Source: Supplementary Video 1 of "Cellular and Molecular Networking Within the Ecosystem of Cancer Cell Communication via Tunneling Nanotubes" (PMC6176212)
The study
The authors examine tunneling nanotubes (TNTs), long thin actin-based protrusions that can link distant cells, in several cultured cancer and non-cancer cell types, and ask what conditions and molecules go with them.

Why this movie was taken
It is a time-lapse of a coculture, re-analysed frame by frame to count TNTs. Human osteosarcoma cells (Mg63.2) express GFP (green); human osteoblasts (hFOB) are stained with the lipophilic membrane dye DiI (red). The colours are overlaid on a grey transmitted-light image, in a single panel. No drug treatment is mentioned. The printed clock runs from day 0, 0:00 to day 1, 15:59 (about 40 h). The paper gives 30 min per image, but 121 frames over this clock would be about 20 min each, so the interval is uncertain. Scale bar 200 µm. The text at top left is a video-converter watermark.

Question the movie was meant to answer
Do thin connections form between cells in this coculture, how many are present at any time, how long does each last, and does their number change over the culture period?

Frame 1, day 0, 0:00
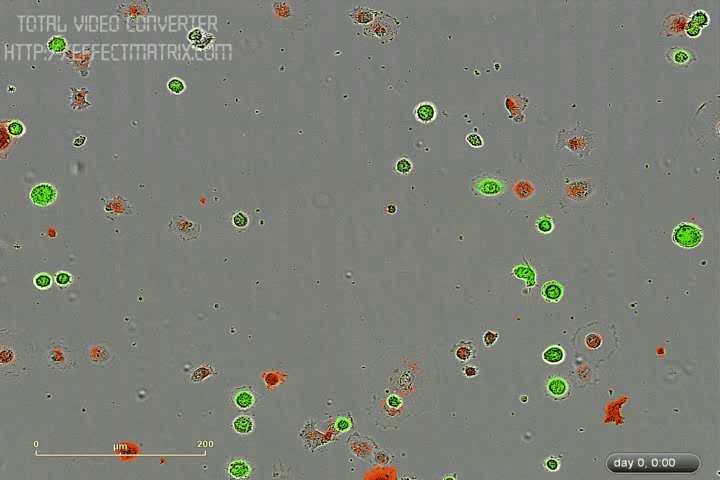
This coculture pairs Mg63.2 osteosarcoma cells, filled with GFP, with hFOB osteoblasts, whose membranes carry DiI, so tumour and bone-forming cells can be told apart and any thin bridge can be assigned to its owners. Tunneling nanotubes are known from other work as actin-based membrane tubes that arise either when a protrusion reaches and joins another cell, or when two touching cells move apart and draw out a tether; some carry vesicles, organelles or proteins. The movie asks whether such links form here, how many coexist and how long they last.

The cells seem to be still settling after plating. Most Mg63.2 cells remain round and refractile, with little adhesion to the substrate, while many osteoblasts have already spread thin, ruffled skirts around a central body. Their DiI is concentrated in grainy patches near the cell centre, probably because labelled plasma membrane has been endocytosed. One bent tumour cell bears fine, straight spikes, either filopodia or retraction fibres, and they end free. A few tumour cells touch or sit on osteoblasts, but most cells are separated by several cell diameters, and I see no clear thread joining two distant cells. Tubes thinner than this image resolves could be missed.

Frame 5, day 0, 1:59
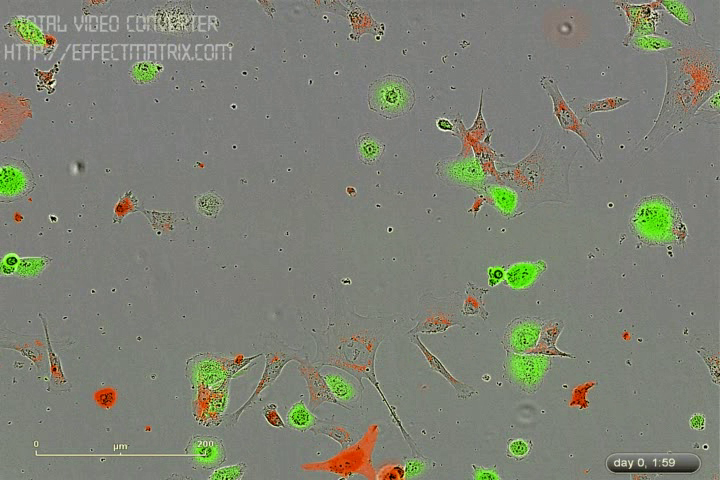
Both cell types have attached and are now spreading, but in different ways. Most Mg63.2 cells have lost their round, refractile outline and flattened into discs with ruffled margins, probably as integrin adhesions let actin push the edge outward. Many osteoblasts have gone further and polarised, turning from rounded or skirted cells into spindles with long tapered arms.

Osteoblasts also move and make direct contact with tumour cells: one has wedged against a tumour pair, and another has reached the large tumour cell. Where DiI and GFP coincide in a cluster, the cells probably overlap, so this is not evidence of transfer.

The spiky tumour cell met its neighbour within half an hour and lost its spikes by 0:59. It then shrank into a blebby body while the neighbour spread, so those spikes left no lasting link. The longest osteoblast process, roughly 100 µm, is broad at its base and tapered, more like a cell arm or trailing tail. I still see no convincing nanotube.

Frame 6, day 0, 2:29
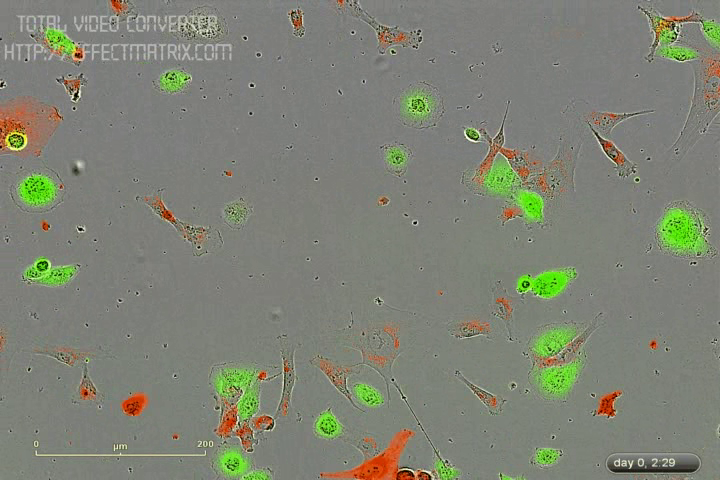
An osteoblast has drawn out the first real candidate for a thin link. Its broad, tapered process has narrowed along most of its length to a straight, beaded thread of roughly 100 µm, running to the margin of a Mg63.2 cell. The far tip barely moved relative to neighbouring cells while the osteoblast body shifted away from it, so the cell probably pulled membrane and cytoskeleton out of an anchored tail. That resembles tether formation, one known route to a nanotube, but the thread could equally be a retraction fibre stuck to the substrate beside the tumour cell. Neither fusion with that cell nor cargo passage is visible; persistence and behaviour on release should help decide.

Elsewhere the osteoblasts keep repolarising. The one wedged against the tumour pair has pushed between them, lost its former tail and extended a new arm outward, while both tumour cells spread further around it. This broad membrane contact needs no tube.

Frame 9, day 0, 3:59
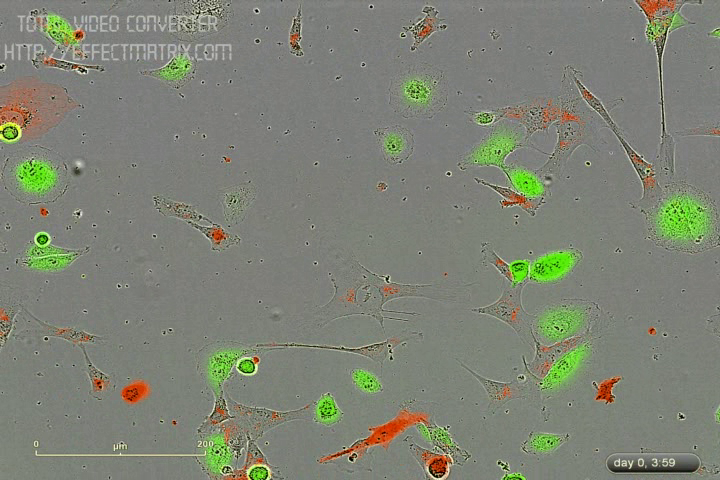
The thin link seen at 2:29 was short-lived: the thread was gone by 2:59, with no visible transfer. The osteoblast probably reeled in or broke its tail, so a retraction fibre or transient tether fits better than a stable bridge.

Osteoblasts make two new long processes by moving. One body migrates away from a tumour cluster while its tail lengthens to roughly 120 µm and ends at a Mg63.2 margin. Another osteoblast loses its broad sheet after 3:29, and by 3:59 a thick cable of about 140 µm ends in a fan-shaped foot, suggesting contractile retraction against remaining adhesions. Both are broad and tapered, hence probably cell tails; neither shows fusion with a target.

Broad contacts increase more clearly. One of two spindle osteoblasts, now aligned end to end, reaches the large tumour cell as that cell spreads evenly, and another osteoblast presses against a small tumour cell that has begun flattening. A Mg63.2 cell in the lower cluster rounds up, perhaps entering mitosis or losing adhesion.

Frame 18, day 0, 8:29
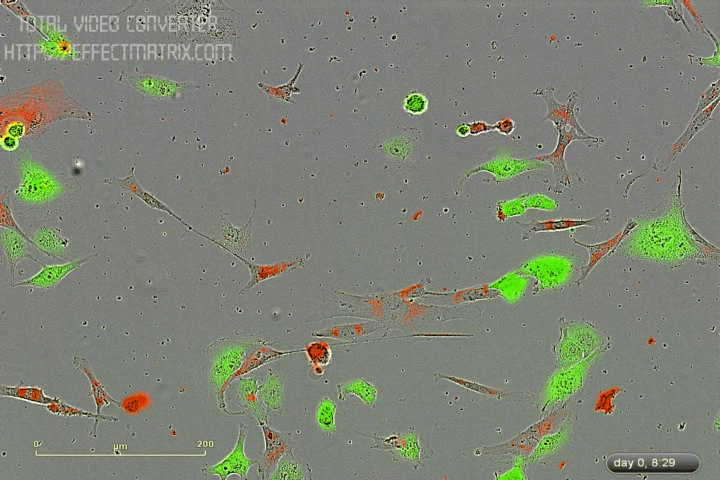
Cell motility has now produced two strong nanotube candidates. The thick osteoblast cable of 3:59 thins to a hair-fine, straight thread of roughly 90 µm at 4:29 and 4:59, running from the margin of a tumour cell, which it also crosses, to the sheet left beside the large tumour cell; it is gone by 5:29. Its fineness suits a nanotube, but its origin from a trailing tail fits a retraction fibre or short-lived tether. The longer-lasting candidate joins two osteoblasts. They touched end to end at 3:59, then moved apart, and their junction is now a thread of about 120 µm, as the tether route predicts. Whether it is open at both ends or held to the substrate is unclear, and I see no cargo pass.

Both cell types are also dividing, which makes thin links by another route. One Mg63.2 cell rounded up by 6:29, had two lobes joined by a narrow neck by 7:59, and is respreading; that neck is probably a cytokinetic bridge, not a nanotube. The cell rounded in the lower cluster at 3:59 was paired by 4:59, so mitosis now looks likelier than detachment. An upper osteoblast rounds by 6:59 and splits in two by 7:29, DiI in both halves.

The large tumour cell has become angular, with osteoblasts along its edges.

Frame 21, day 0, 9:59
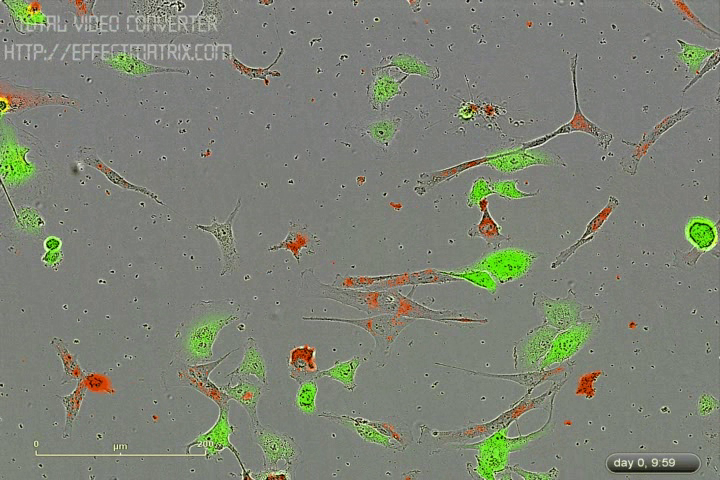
The osteoblast link I rated as the best nanotube candidate at 8:29 has failed. Its thread still ran past a weakly labelled cell at 8:59; by 9:29 the DiI-rich partner had detached and the other osteoblast's process reached only that cell, and by 9:59 all three were separate. The thread probably included that cell's arm, so a tether or tail pulled apart by migration fits better than a stable bridge; I see no transfer.

Tumour cells keep dividing. The round cell at upper centre became a daughter pair by 9:29, and a spindle-shaped cell at the left rounded by 9:29 and had two lobes by 9:59. The large tumour cell rounded up within 30 minutes and stayed refractile, probably entering mitosis. This ended its broad osteoblast contact; the fine spike at 9:29 is probably a retraction fibre.

A migrating osteoblast trails a roughly 100 µm tail with a free end. Another meets a tumour cell at a DiI clump already present at 8:29, so that label is not new transfer.

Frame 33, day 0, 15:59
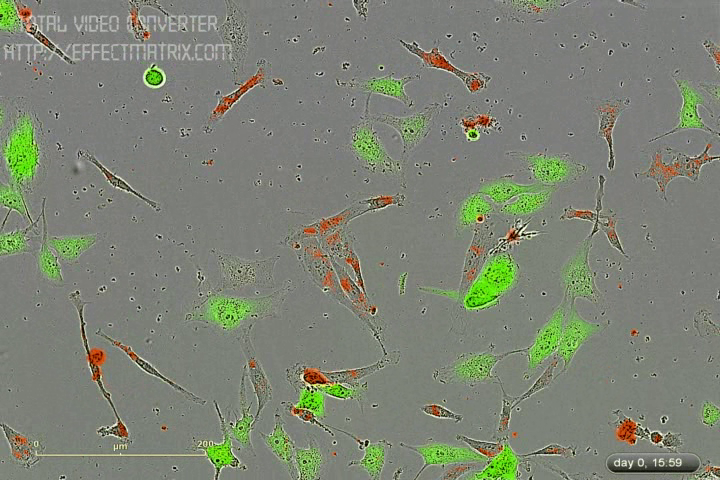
Cell death now joins migration and division in reshaping the contacts. The large tumour cell that rounded did not divide, as I had supposed: it blebs from 10:29 and is a ragged mass by 12:59, still holding GFP when last clearly seen at 13:59, so it was probably dying before its membrane burst. A rounded osteoblast beside the bright tumour pair stays round for hours, then blebs and shrivels, probably also dying.

Links follow both movement and division. An osteoblast stretches a process of roughly 100 µm along a tumour cell at 10:59, but the connection is gone by 11:29. Another osteoblast rounds by 11:59 and splits by 12:29 while keeping a beaded thread of roughly 70 µm to a neighbouring osteoblast until 13:29; this is probably a retraction fibre, which dividing cells commonly keep. One tumour cell draws a thin neck by 11:59, yet later regains broader contact; its bright neighbour meanwhile rounds and becomes a pair. At upper centre, a tumour cell extends an arm that ends free at 12:59, meets its sister cell by about 13:59 and still does. Contact here came by outgrowth, not separation, but its tapered base leaves an ordinary cell arm possible, and no cargo is visible.

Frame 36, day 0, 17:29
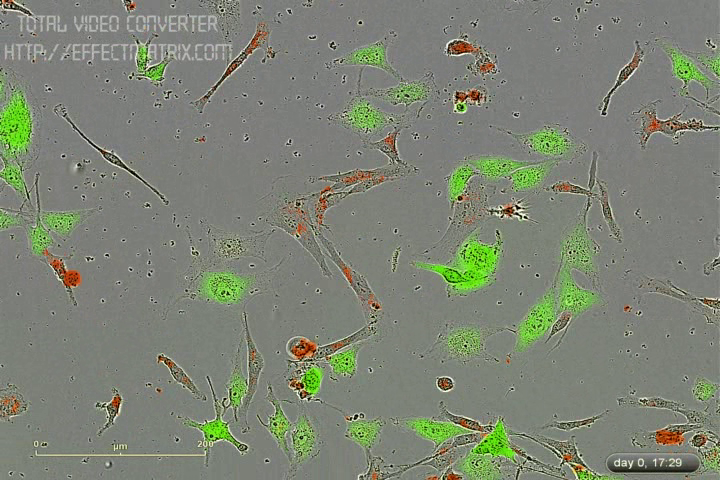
Migration is again making and breaking thin links within an hour. The spindle osteoblast below the tumour trio stretches a straight process of roughly 100 µm to the lower cluster by 16:29; by 16:59 it is gone and the cell has shortened beside the tumour cells. A retracting tail or transient tether fits better than a stable nanotube. At the left, a long osteoblast releases its lower end, separating from a small osteoblast, and shortens toward a Mg63.2 cell until they touch, probably by actomyosin contraction pulling the body toward its remaining adhesions.

Two tumour–tumour connections outlast these. The upper-centre process is still present about 3.5 h after it met the sister cell, and a shorter process from a spread tumour cell still reaches or nearly reaches the trio. Both could be ordinary cell arms, and neither shows cargo transfer.

The round tumour cell at upper left divides by 16:29 and its daughters respread. The osteoblast beside the bright tumour pair loses that contact by 16:59 and fans out against the tumour cells above.

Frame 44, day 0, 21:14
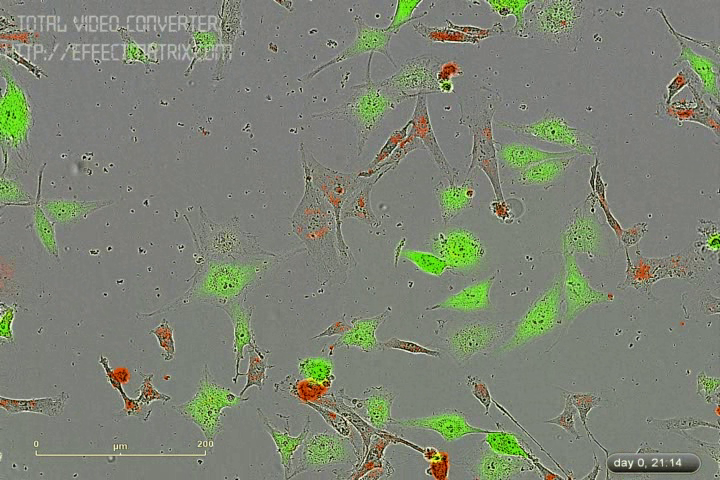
Separation is now undoing many broad contacts, and only some leave a thin process behind. The osteoblast spanning the gap to the lower cluster lets go by 18:59, compacts by 19:29, and the chain then spreads into flat cells above, probably as contraction overcomes its weakest adhesions. In the bright tumour group, one cell slides off its neighbours between 18:59 and 19:59 with no visible thread, so parting alone does not guarantee a tether.

By contrast, an osteoblast leaving the bottom cluster draws a straight process over 100 µm long past a tumour cell by 20:59; a migratory tail is likeliest. Another osteoblast's tail reaches the bright group at 19:29 but withdraws by 19:59. Near the bottom cluster, an osteoblast rounds by 18:59 and has two lobes by 19:29; its daughters spread by 20:59, so division keeps adding new neighbours.

The upper-centre tumour–tumour process remains, now about 7 h old, while the short one toward the trio is no longer clear. DiI specks at two tumour-cell edges could be adhering debris, so they do not show transfer. The round osteoblast below the bright group respread and migrated, so its rounding was not death.

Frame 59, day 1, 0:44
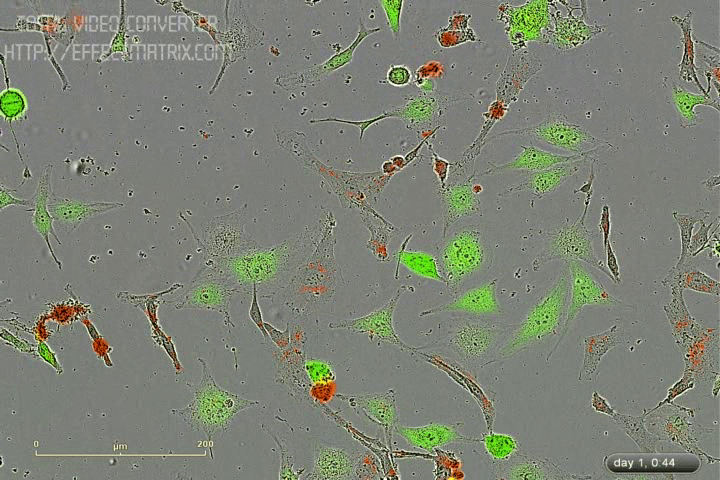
Osteoblast division is again rearranging the contacts. An osteoblast beside the left-central tumour cells is a round, refractile body at 23:29 and two lobes by 23:44; by 0:14 two small spindles stand in its place, end to end, and by 0:44 they bridge a tumour cell and the osteoblast above the bright tumour–osteoblast doublet. That junction may be cytokinetic, not a nanotube. A second osteoblast, at upper centre, rounds and looks two-lobed by 0:44. A third recoils to a compact body on thin fibres by 22:14 and re-extends by 22:29 without dividing, so its rounding was contractile.

The tumour cell beside the first division supplies clear evidence about thread origin. It trails a straight process of roughly 80–90 µm, which thins and breaks into beads left behind as the cell withdraws, so this was a substrate-anchored retraction fibre. The bright tumour cell at upper left rounds by 0:44, probably for mitosis, with similar threads above and below it.

The upper-centre tumour–tumour process breaks as its cells separate: taut at 22:14, it is a short stub by 22:29, after some 8.5 h of contact. A central tumour cell and an osteoblast, touching from about 22:14, remain joined by a tapered process; no transfer is visible.

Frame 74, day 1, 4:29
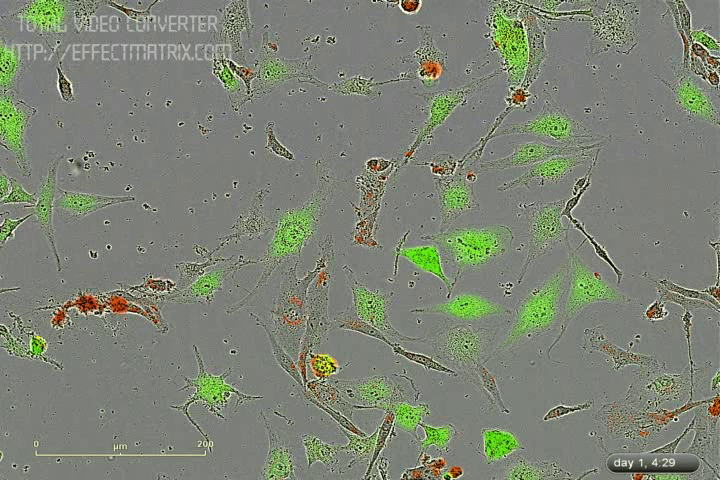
A burst of tumour-cell divisions is resolving into separate cells while close contact between the two cell types deepens. The bright tumour cell at upper left has two daughters by 1:14, which respread, confirming mitosis. The daughter osteoblasts above the doublet slide apart by 1:59, so their junction was a brief cytokinetic link. A lower tumour cell is round by 2:14 and cleaves by 2:44, its halves still joined by a narrow neck at 3:44. A weakly labelled tumour cell beside the left-central group cleaves by 1:44, and as its daughters crawl apart a beaded strand of roughly 50–60 µm spans them by 4:29. It is either a drawn-out cytokinetic bridge or an arm, so sisters can make a nanotube look-alike.

In the doublet, GFP and DiI were side by side but overlap from 1:59 and fill one compact, grainy body by 4:29. Stacking, engulfment or death would explain this; with no tube visible, it is not evidence of nanotube transfer.

The osteoblast touching the central tumour cell pulls its body against it, thins its tail by 3:14 and releases the far end by 3:44. By contrast, an osteoblast process below the upper bright cluster is drawn into a straight cable of roughly 90–100 µm by 3:14 and persists, though it is probably an ordinary arm.

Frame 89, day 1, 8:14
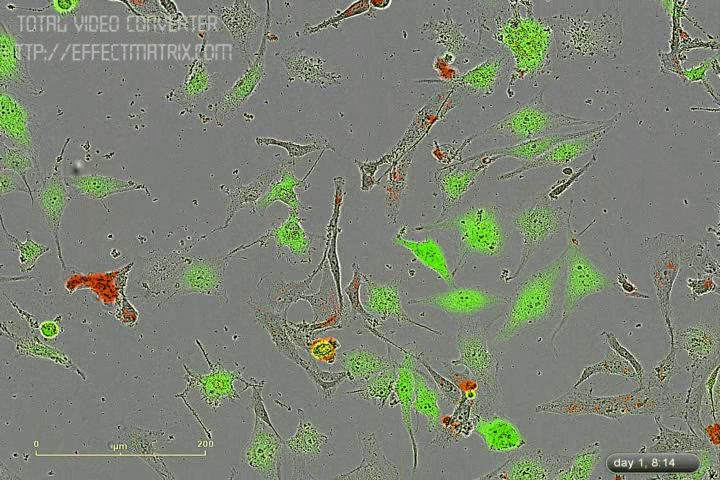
Division and migration are still making and breaking the links. The DiI-labelled osteoblast above the compact GFP/DiI body rounds by 5:44, has two lobes by 6:59 and respreads by 7:44; DiI grains lie in both lobes, so division itself probably shares out endocytosed dye. The large Mg63.2 cell to its upper left goes from spread at 6:14 to two refractile lobes at 6:59. A thin process of roughly 80 µm from it reached a spindle osteoblast at 5:59; the process held while the cell rounded at 6:29 and recoiled by 6:44, as a retracting arm would.

The clearest new thin link joins two osteoblasts below the central tumour cells. Already end to end at 4:29, they move apart after 6:59, and by 8:14 a straight thread of roughly 100 µm remains. This supports tether formation, though a long tail is possible and no cargo passes visibly.

The tumour trio makes longer contacts. One cell's narrow process, roughly 70 µm, reaches a compact, blebbed osteoblast from about 5:29 to 7:59, and a second cell's arm lies along a neighbouring tumour cell from about 5:59. The cable below the upper bright cluster has gone. The compact GFP/DiI body stays immobile, consistent with death or engulfment. A small GFP-positive bead beside a DiI-rich clump is probably debris, not demonstrated transfer.

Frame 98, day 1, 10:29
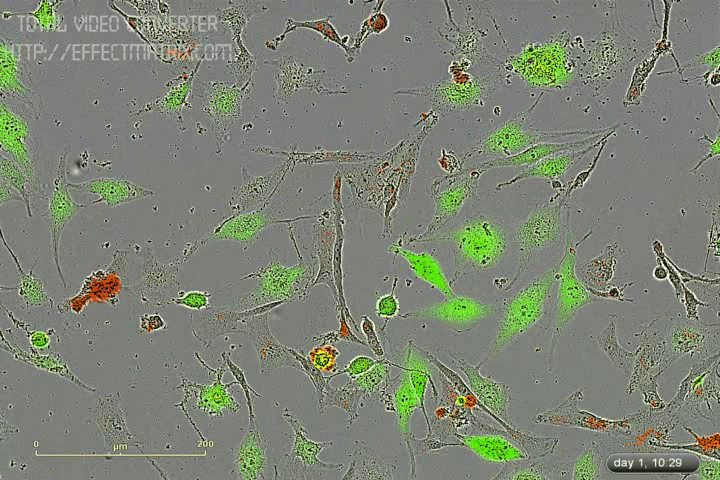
The osteoblast link drawn out at 8:14 has already failed. By 8:44 its upper cell is a free spindle that later shortens, while the lower cell elongates past the DiI-rich clump. That early rupture favours a transient tether or migratory tail over a stable nanotube. The clump and its GFP-positive bead stay near the same place as the osteoblast glides past, which fits adhering debris rather than cargo.

Three spread Mg63.2 cells then contract: one beside that spindle and one at the left compact between 9:44 and 10:14, and one of the pair beside the GFP/DiI body does so by 10:29. Mitotic rounding is likely but death is possible; their spikes are probably retraction fibres. The fine thread of roughly 50 µm from that pair toward the bright tumour cells is different: it is already present at 9:59, while both cells of the pair are spread, so rounding did not make it. A leftover osteoblast tail or an older tether between the tumour cells is likelier.

At upper centre, an osteoblast extends into a neighbour by 9:44, making broad contact. At the left, a small cell or fragment leaves the DiI-rich osteoblast through a narrowing neck that parts by 10:14.

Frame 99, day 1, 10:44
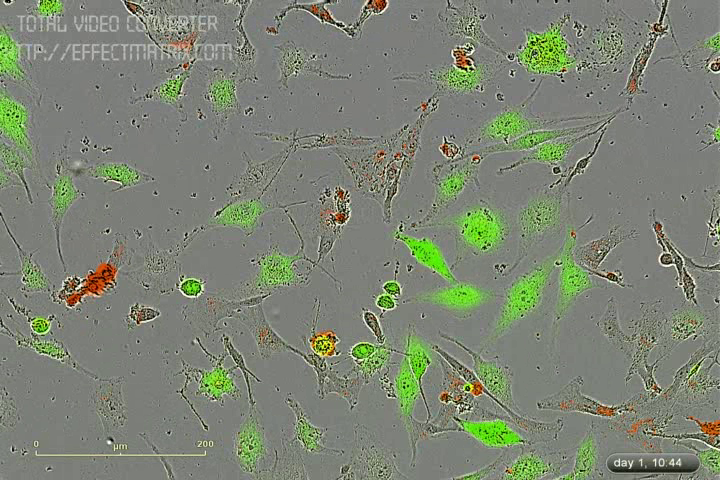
At least one of the three contracting Mg63.2 cells was in mitosis, since the round cell beside the small osteoblast spindle is now two refractile lobes. Cleavage within about 15 minutes fits actomyosin ring constriction, and any bridge left between these daughters would be cytokinetic, not a nanotube. The left cell is now fully round, so mitosis is likely there too; the third is still rounded beside a spread cell, and its fine thread toward the bright tumour pair persists.

The fastest change is in the long vertical osteoblast, which collapses from nearly 200 µm to a compact, grainy body against its neighbour. Its lower end withdraws roughly 100 µm, taking its DiI with it and ending its contact near the GFP/DiI body. Stored contractile tension probably drove the recoil once adhesions failed, though early mitotic rounding or death is possible. The GFP/DiI body is unchanged, so parting shows no transfer.

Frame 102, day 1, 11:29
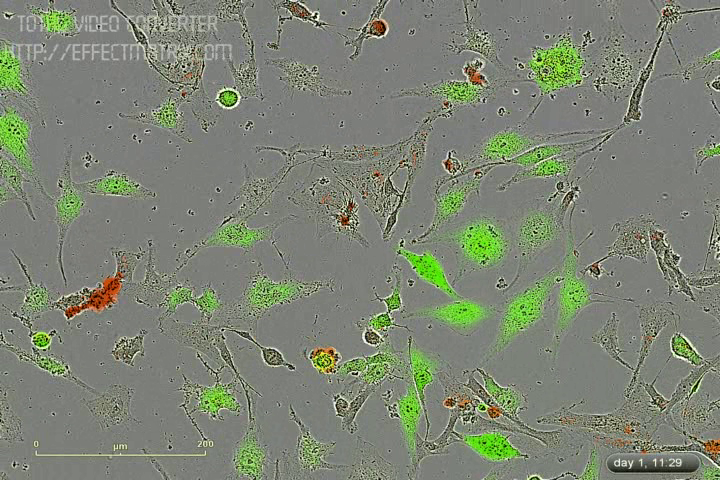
All three contracting Mg63.2 cells have now proved mitotic. The left cell and the one beside the GFP/DiI body are each two-lobed by 10:59, and their daughters flatten by 11:14, so death is ruled out. The first pair also respreads, putting out spikes while a narrow, probably cytokinetic neck still joins the daughters. The fine thread toward the bright tumour pair was there before its neighbour rounded, lasted through the cleavage at 10:59 and is no longer clear by 11:29. Rounding therefore need not break such a strand; it may have been swept up as the daughters respread. Another tumour cell, at upper left, rounds by 11:14, probably entering mitosis.

The collapsed vertical osteoblast fans out again by 11:14 without dividing, DiI still clustered near its centre, so its recoil was adhesion loss rather than death or mitosis. A spindle osteoblast near the GFP/DiI body then loses its broad lower contact by 11:29 and compacts, leaving a roughly 50 µm tapered tail toward a spread neighbour. Migration probably made this link too; I see no transfer.

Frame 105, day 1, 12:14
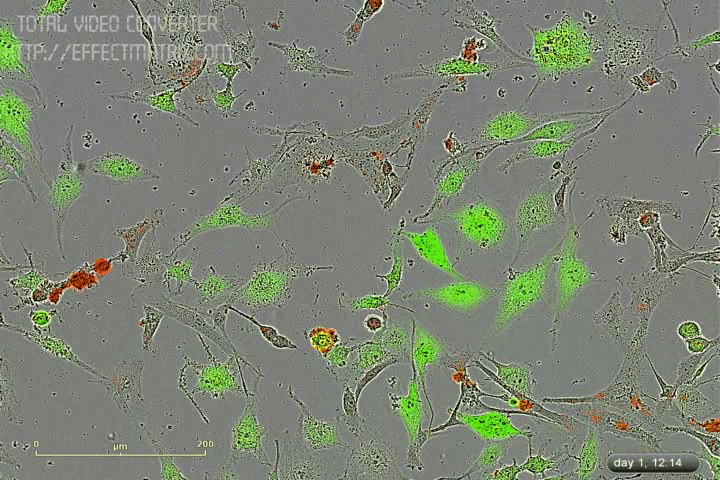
The upper-left Mg63.2 cell that rounded earlier was indeed in mitosis: it is two-lobed by 11:44, and its daughters are angular and respreading by 12:14. At the right, another tumour cell rounds fully by 11:44 and has two lobes by 12:14, so any neck there would be cytokinetic.

The long upper-right osteoblast recoils from over 100 µm to a compact, grainy body, probably contracting as its anchorage fails; thin processes from the tumour trio still reach toward it. The DiI-rich mass at the left is drawn out into a row of rounded lobes by 11:59. It had the same lobes from 0:44 to about 4:59, so this is not a fresh break-up; it is probably a clump of dead or dye-laden cells pulled by the osteoblasts attached to it. DiI is known to stay in dead cells (PMC10353338).

In the lower cluster, two DiI-rich clumps move apart and a thin arm spans the widening gap, as in tether formation. The GFP-positive bead beside one clump, which I described as staying put, now shifts tens of micrometres with it, so it is probably attached to or engulfed by that osteoblast. This does not show delivery through the arm.

